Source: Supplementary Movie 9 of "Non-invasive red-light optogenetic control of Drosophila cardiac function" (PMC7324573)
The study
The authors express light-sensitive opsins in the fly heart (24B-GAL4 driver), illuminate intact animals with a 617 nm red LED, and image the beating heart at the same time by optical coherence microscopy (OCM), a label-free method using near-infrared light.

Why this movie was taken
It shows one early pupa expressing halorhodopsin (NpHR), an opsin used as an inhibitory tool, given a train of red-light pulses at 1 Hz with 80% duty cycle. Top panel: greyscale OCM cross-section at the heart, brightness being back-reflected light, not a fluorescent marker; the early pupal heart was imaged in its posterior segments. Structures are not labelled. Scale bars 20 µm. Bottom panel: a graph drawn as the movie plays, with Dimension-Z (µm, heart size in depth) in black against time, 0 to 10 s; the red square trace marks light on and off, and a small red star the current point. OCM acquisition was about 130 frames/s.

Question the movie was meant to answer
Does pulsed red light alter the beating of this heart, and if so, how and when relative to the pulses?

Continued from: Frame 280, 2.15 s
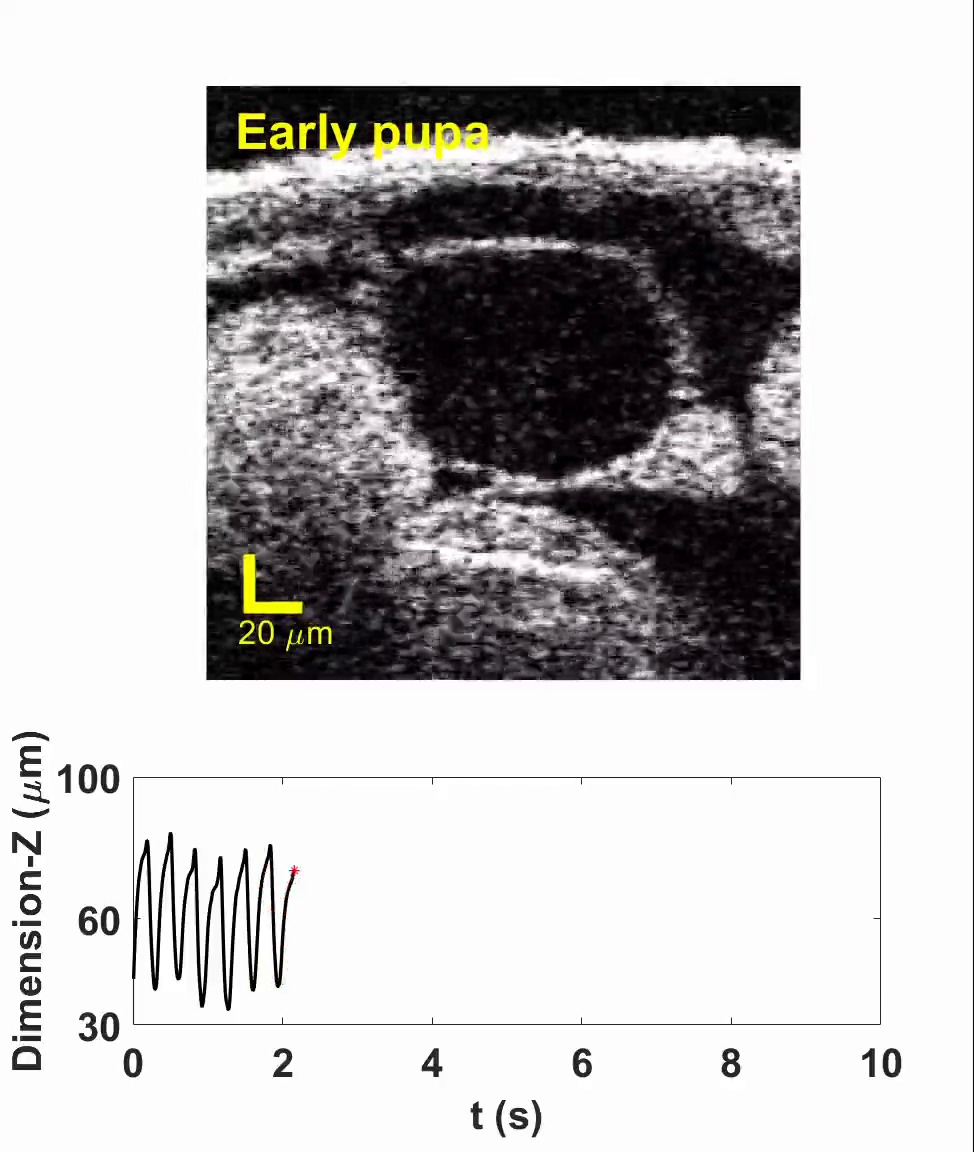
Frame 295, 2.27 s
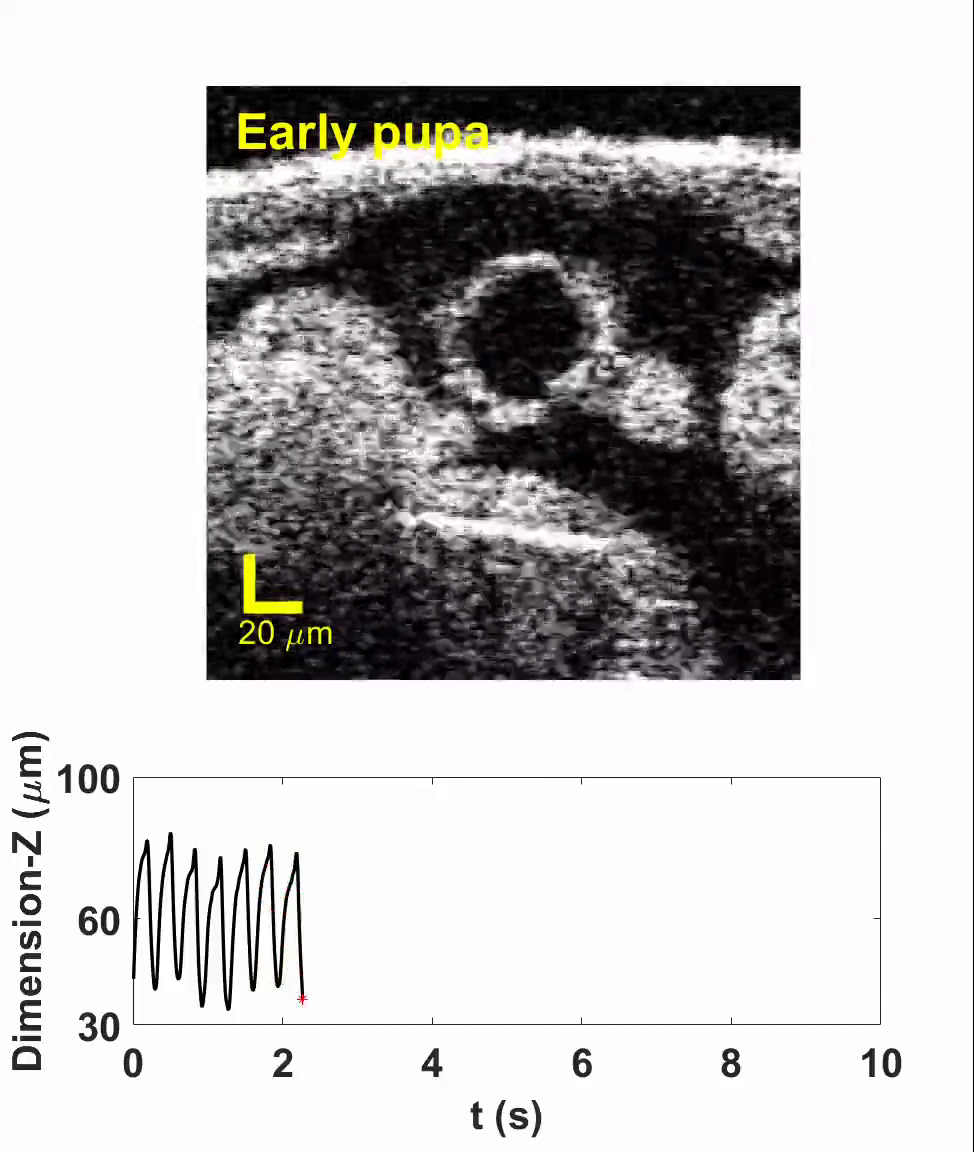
The cardiomyocytes fire a seventh time, still with no light plotted, so halorhodopsin has not been tested through 2.27 s. The beat begins about 0.34 s after the last peak, at the slow end of the spontaneous range. Filling stops near 79 µm at 2.18 s, and depth then falls to about 37 µm. A slightly smaller filled size therefore did not weaken the contraction.

The roof arches and loses its corners while depth is near its peak, again pointing to ring tension preceding the main fall. The wall then closes at a fairly steady, fast rate and thickens. Lumen width falls by more than half, so nearly four-fifths of the filled cross-section is lost, presumably as haemolymph displaced along the tube.

The floor peels away unevenly: one ventrolateral edge stays drawn toward the tissue below until about 2.23 s, suggesting an attachment or adhesion there. Neighbouring fat body also moves inward, and the haemolymph space around the heart widens, so each stroke probably stirs the surrounding fluid and loads the tissues that help reopen the tube.

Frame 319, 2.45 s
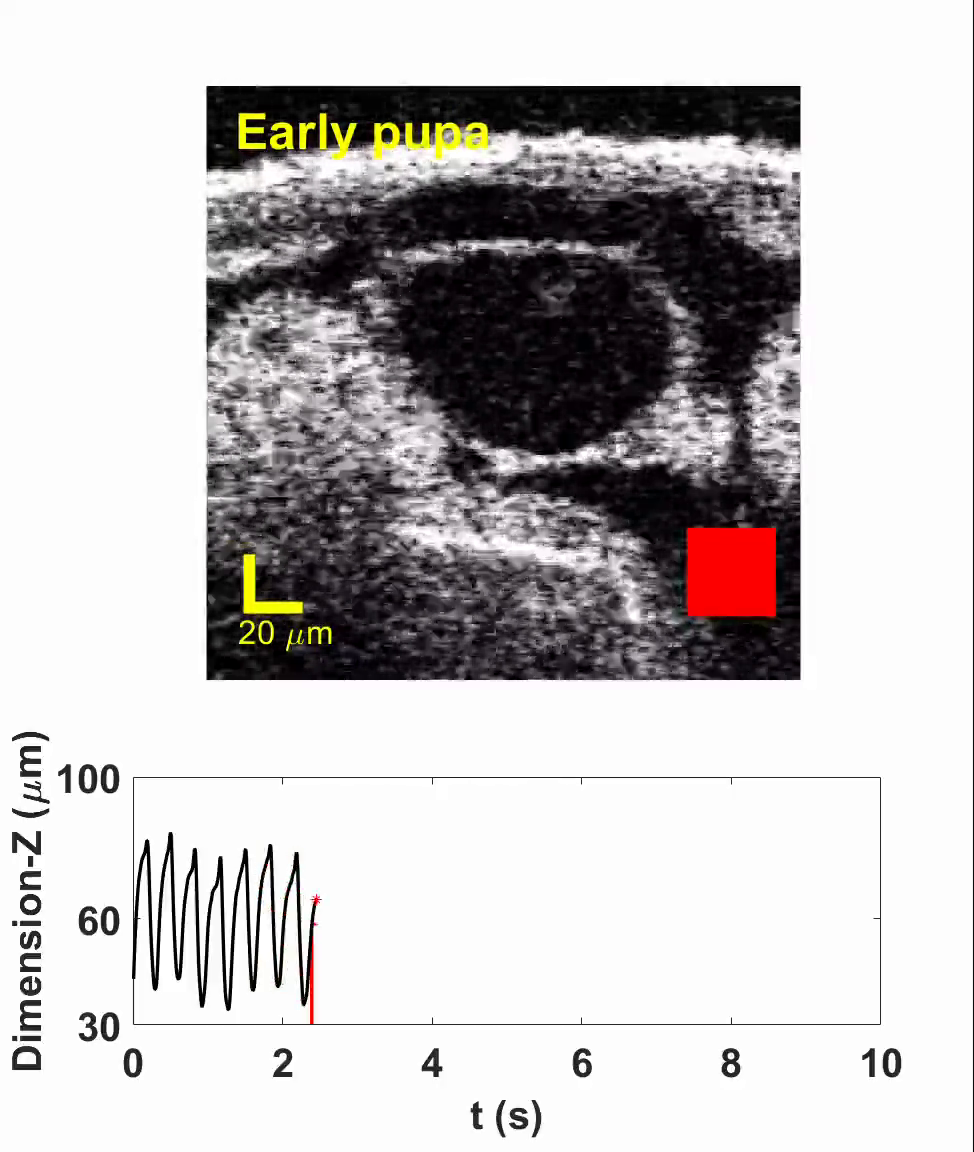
The first red light reaches the heart while it is already relaxing, so halorhodopsin did not start this diastole. Depth bottoms at about 36 µm near 2.29 s and has recovered to about 58 µm when the light comes on at about 2.39 s. Again the roof flattens between its corners before the floor descends far, and the lumen ends more than twice its systolic width.

Under light, filling continues to about 66 µm and slows, much as in unlit beats. Chloride pumping is probably already hyperpolarising the cardiomyocytes, but muscle that is relaxing anyway would show little change. The informative moment is next: at 0.31-0.34 s after the 2.18 s peak, the pacemaker should fire around 2.49-2.52 s. Effective inhibition should delay or abolish that contraction and leave the tube open.

A particle appears beneath the roof and stays in section for at least 0.06 s, ending as a faint ring, probably a haemocyte. Flow along the tube may be slow there during late filling.

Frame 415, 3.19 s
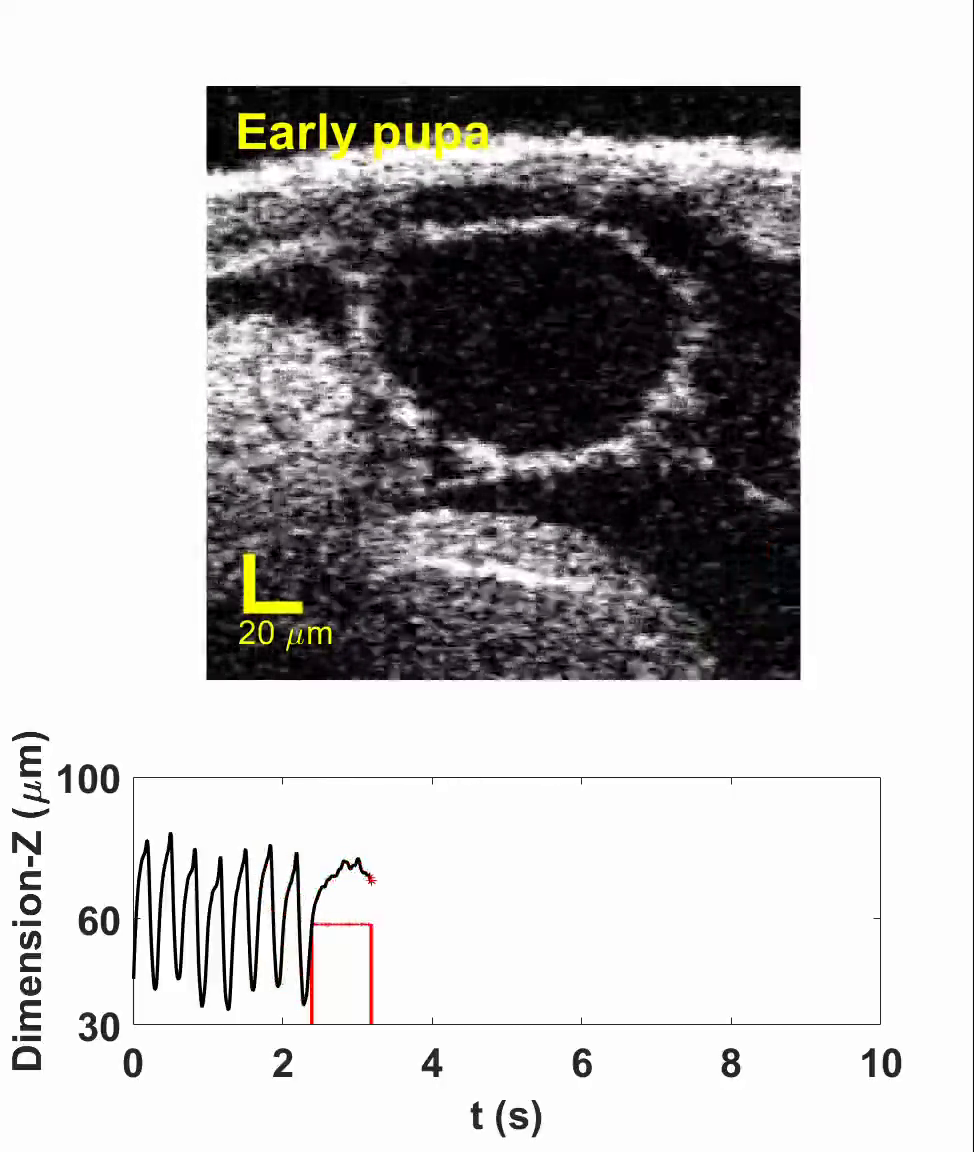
Red light stops the heart in diastole: the contraction due at about 2.49-2.52 s never comes, and nor do those expected near 2.83 and 3.16 s. Depth instead climbs slowly from 66 µm to about 77 µm, within the normal filled range, then eases to about 71 µm as the pulse ends near 3.19 s. This is what chloride pumping by halorhodopsin should do, holding cardiomyocytes below threshold with little cross-bridge tension. One section cannot separate a silenced pacemaker from blocked local excitation, and only opsin-free controls would exclude a direct light effect.

The late decline is not a weak beat, because the lumen stays wide and the wall thin. The attached clump thins, the fat body draws away and a fine strand appears beside the ventral wall, perhaps an alary or diaphragm fibre. The heart may be sliding through the section; 24B-GAL4 is known to drive in other muscles, so body-wall relaxation could contribute.

Light has just gone off, and no contraction has yet returned.

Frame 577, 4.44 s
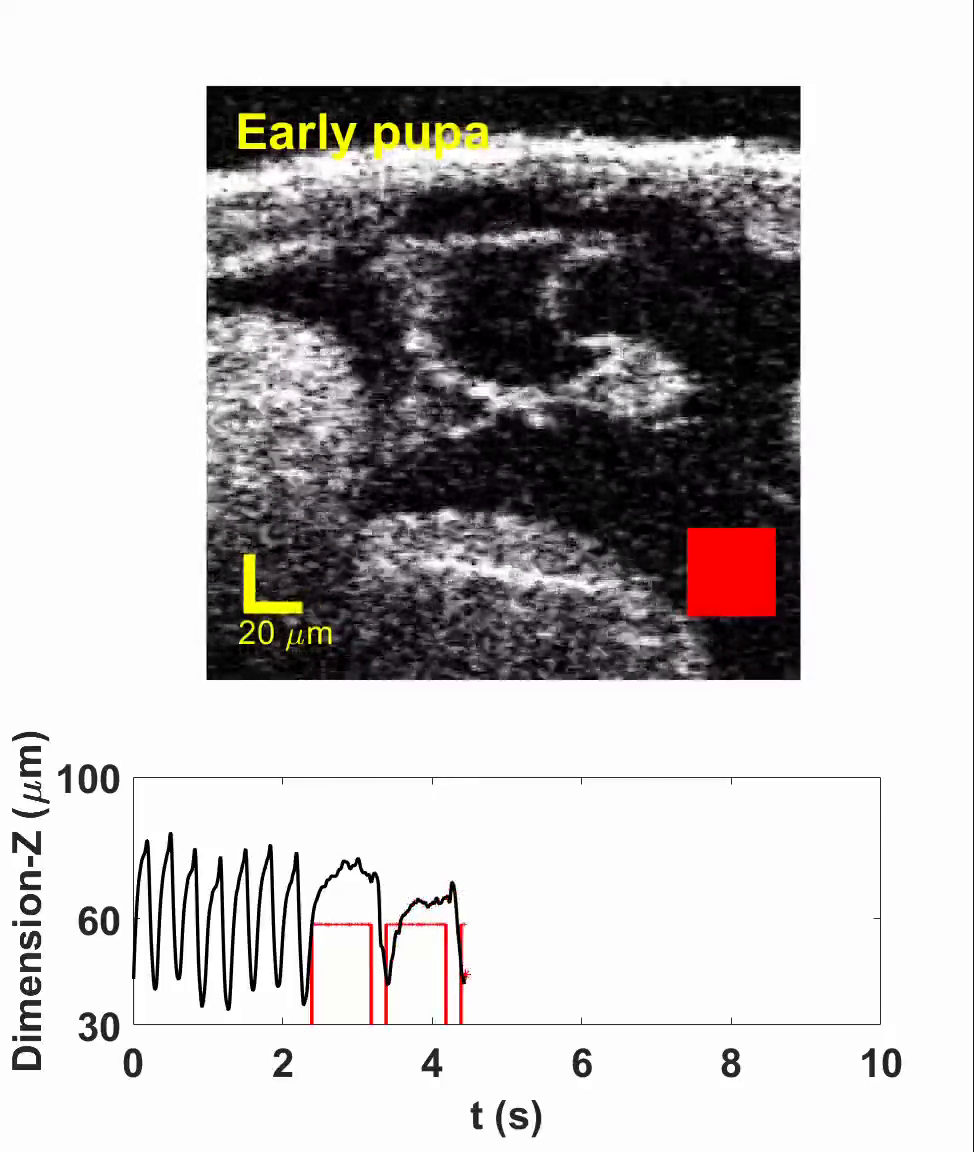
The heart now beats once per dark gap, so pulsed light has slowed it from about 3 Hz to 1 Hz in step with the pulses. After light-off near 3.19 s, the cardiomyocytes contract from about 3.26 s, and depth falls to about 42 µm as light returns. No beat occurs in the next 0.8 s of light. The second release near 4.19 s brings contraction from about 4.28 s, nearly complete when light returns near 4.39 s. This short, repeated delay suggests release from inhibition, perhaps with some rebound. Light arriving this late does not prevent the contraction already under way.

Under the second pulse the heart is relaxed but underfilled. Depth levels near 65 µm, yet the side walls bow inward between roof and floor, a shape not taken in unlit refilling, and the cross-section ends about a third smaller than in the first pulse. Inward bowing points to slack muscle at low internal pressure, with the attachments holding the roof and floor apart. Just before the second contraction, the lumen swells by about half within 0.05 s and becomes round. A neighbouring segment probably contracts first and pushes haemolymph in.

The attached clump reappears and the fine strand vanishes by 3.61 s, so sliding through the section also limits size comparisons, but not beat timing.

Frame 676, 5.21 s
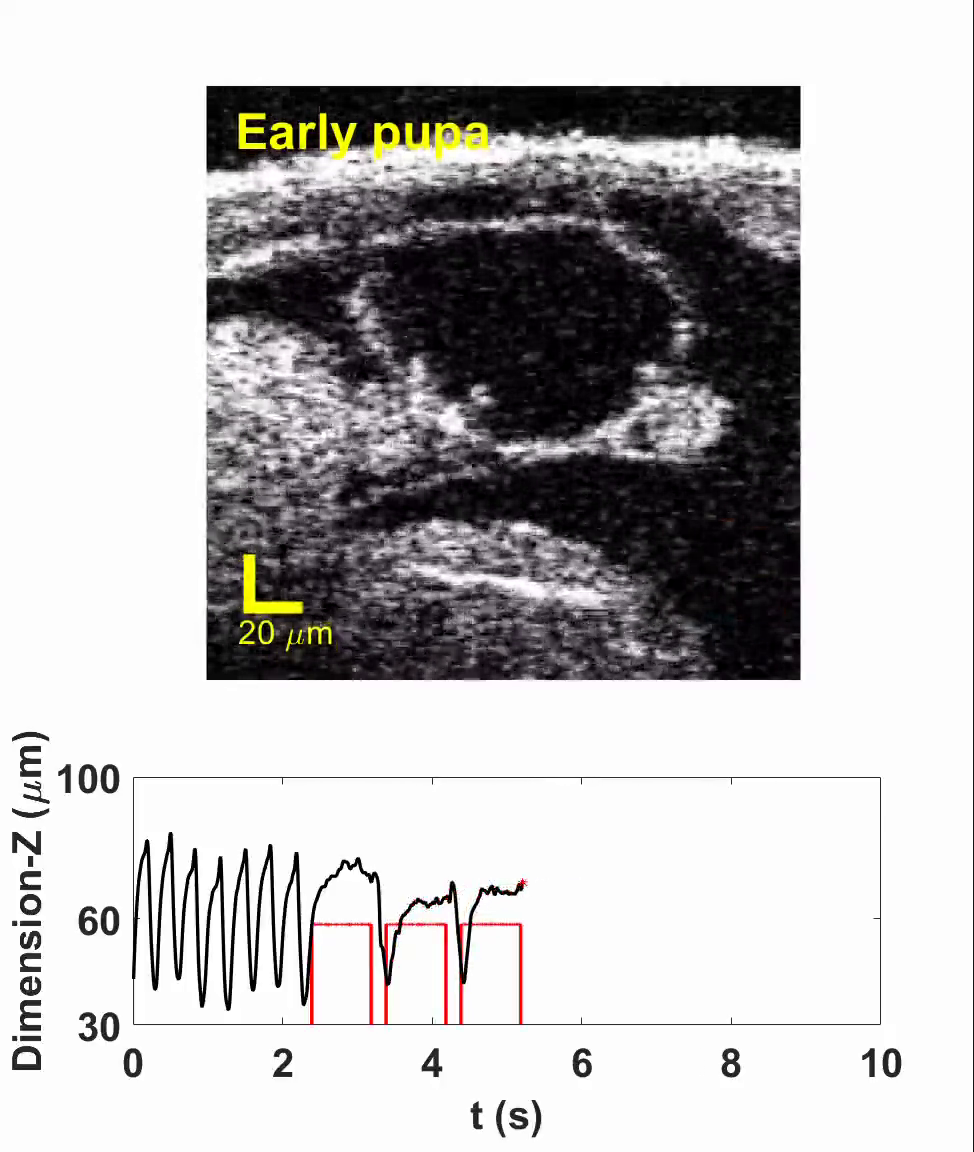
Red light holds the heart in diastole for a third full pulse. Refilling from about 42 µm proceeds under light, reaches 68 µm by 4.70 s and then stays nearly flat, with none of the two beats the unlit 3 Hz pacemaker would have fitted in. Inhibition shows no fading, so chloride accumulation has probably not yet undermined halorhodopsin.

The tube reopens in depth before it fills. The floor drops first while the side walls stay close together at 4.57 s, straight or bowed inward; the lumen then widens by about half and still grows after depth levels off. In unlit beats the sides moved apart first. Muscle pulling on a ring would round it, so these walls are more likely slack, with haemolymph trickling in while the attachments hold floor and roof apart. Depth alone therefore misses this late filling. The corners also round off as the tube widens without contracting, so rounding indicates active tension only when the tube narrows.

A particle lies in the lumen near 4.8 s, so some haemolymph probably still moves. Light has just ended near 5.19 s; no contraction has returned, but the earlier delay predicts one at about 5.27 s.

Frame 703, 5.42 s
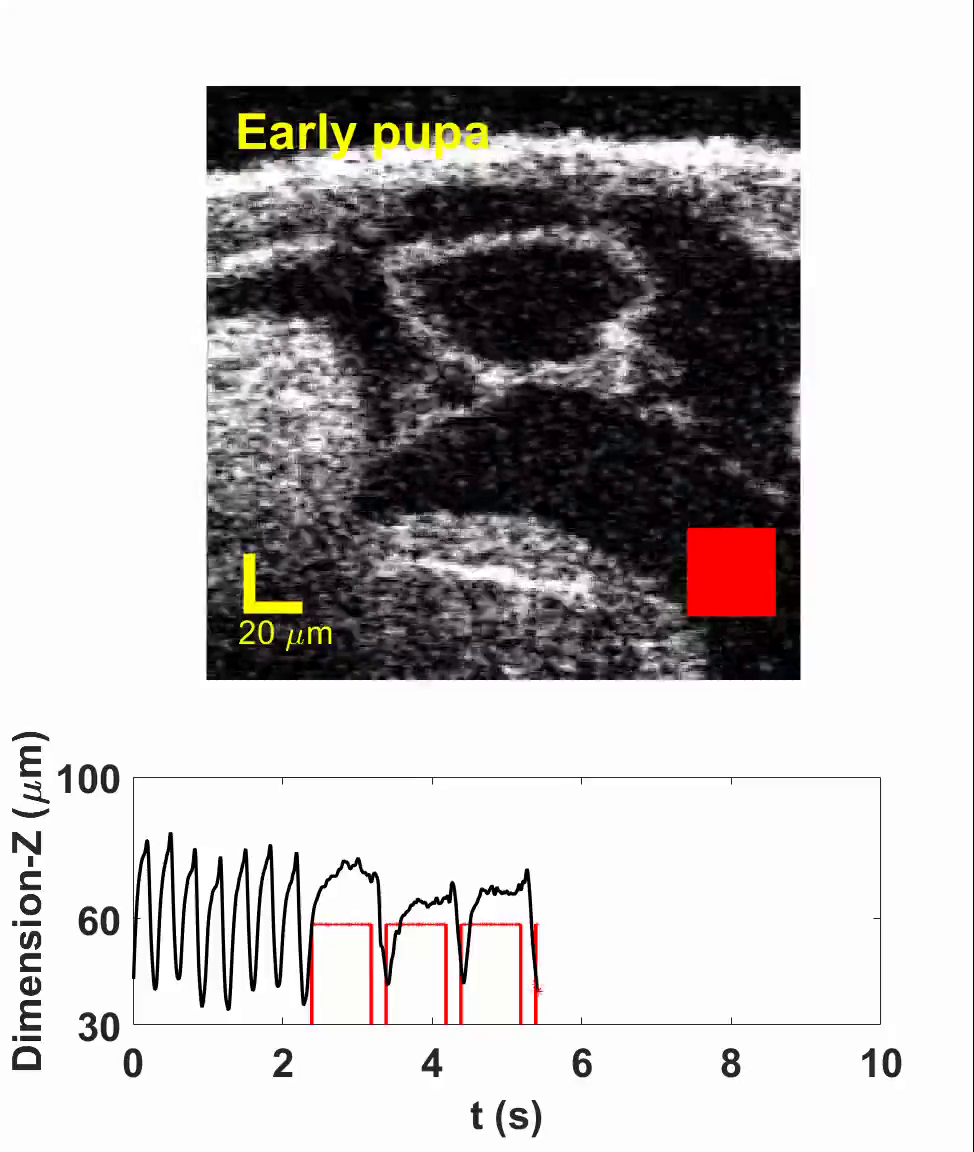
Freed from inhibition, the cardiomyocytes fire on cue: light ends near 5.19 s and depth starts falling about 0.09 s later, so a third dark gap gives a third beat. First, the lumen deepens from about 70 to 73 µm and widens from about 91 to 111 µm, so its cross-section grows by nearly a third in about 0.07 s. That is added volume, not reshaping. The rise is absent from the preceding lit plateau, so it probably needs activity, perhaps a neighbouring segment contracting slightly earlier and pushing haemolymph into this slack stretch.

Depth then drops to about 40 µm over roughly 0.14 s, against 0.09-0.12 s in unlit systole, and the main fall in cross-section is also slower. Activation may be less synchronous after inhibition. Width falls by about a third, less than the halving seen in unlit beats, so the lumen empties less completely here. Light returns near 5.39 s, with most shortening done, so it cannot cancel this beat.

The clump thins and fine strands appear on both sides of the ventral wall, perhaps alary or diaphragm fibres. They were also seen in the relaxed heart at 3.19 s, so sliding through the section probably brings them into view.

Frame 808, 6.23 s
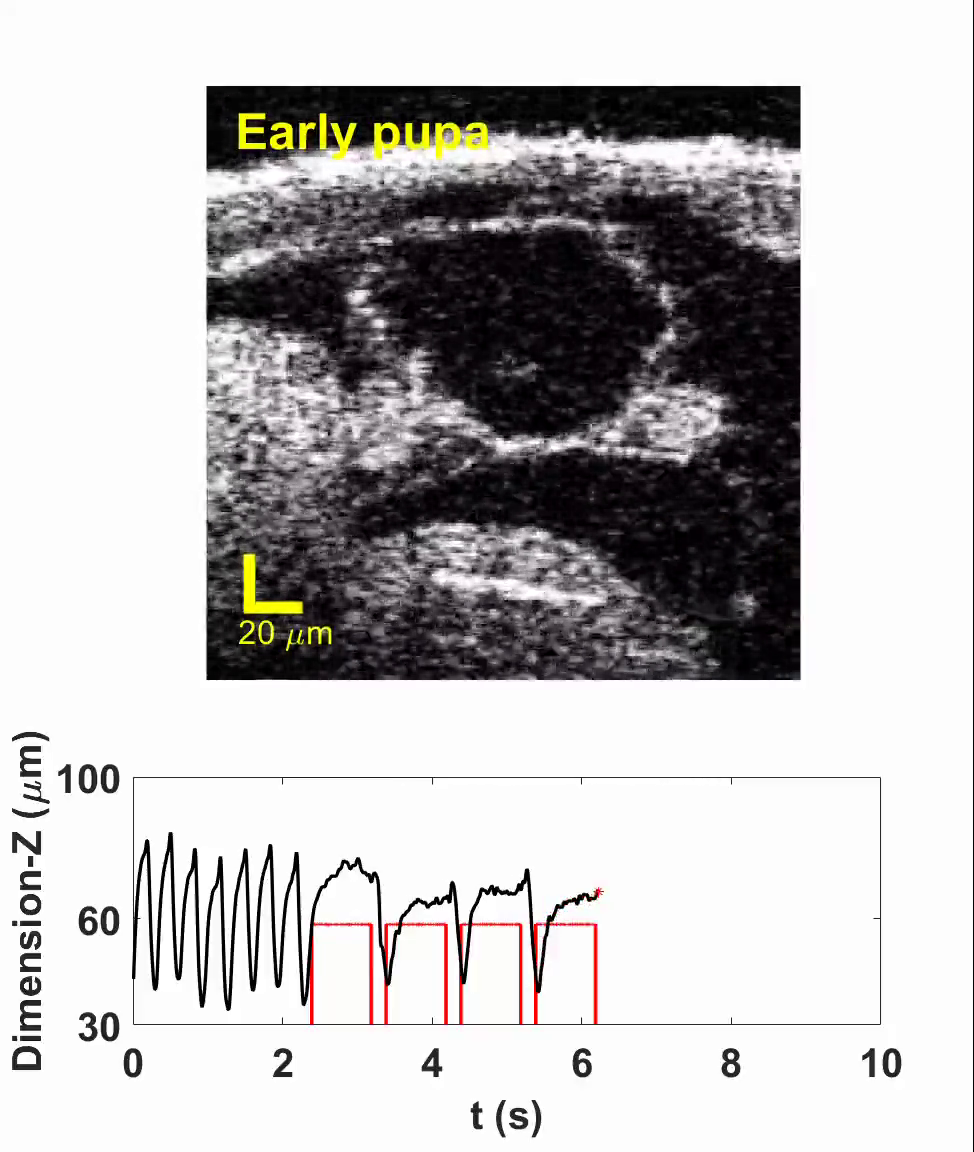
Red light silences the heart through a fourth full pulse, so inhibition still shows no fatigue: about 0.8 s passes without a contraction, time for two beats of the unlit 3 Hz pacemaker. The contraction already under way at light-on ends in a trough near 40 µm, and the cardiomyocytes then relax under light. Depth recovers to about 60 µm by 5.56 s, then creeps to about 67 µm, close to the previous two lit plateaus.

The heart again opens in depth before it fills. At 5.56 s the floor is already down but the lumen is no wider than at 5.42 s, with one side wall bent inward; it then widens by a third to a half while depth gains little. This repeats the slack, underfilled shape of the last two pulses, as expected if relaxed muscle is held open by its attachments and haemolymph enters only slowly. The attached clump has also returned, so the heart probably slides through the section with each beat, and part of the change could be a change of level.

Particles in the lumen at 5.96 and 6.23 s suggest residual haemolymph movement. Light ended near 6.19 s; the next contraction is due around 6.28 s.

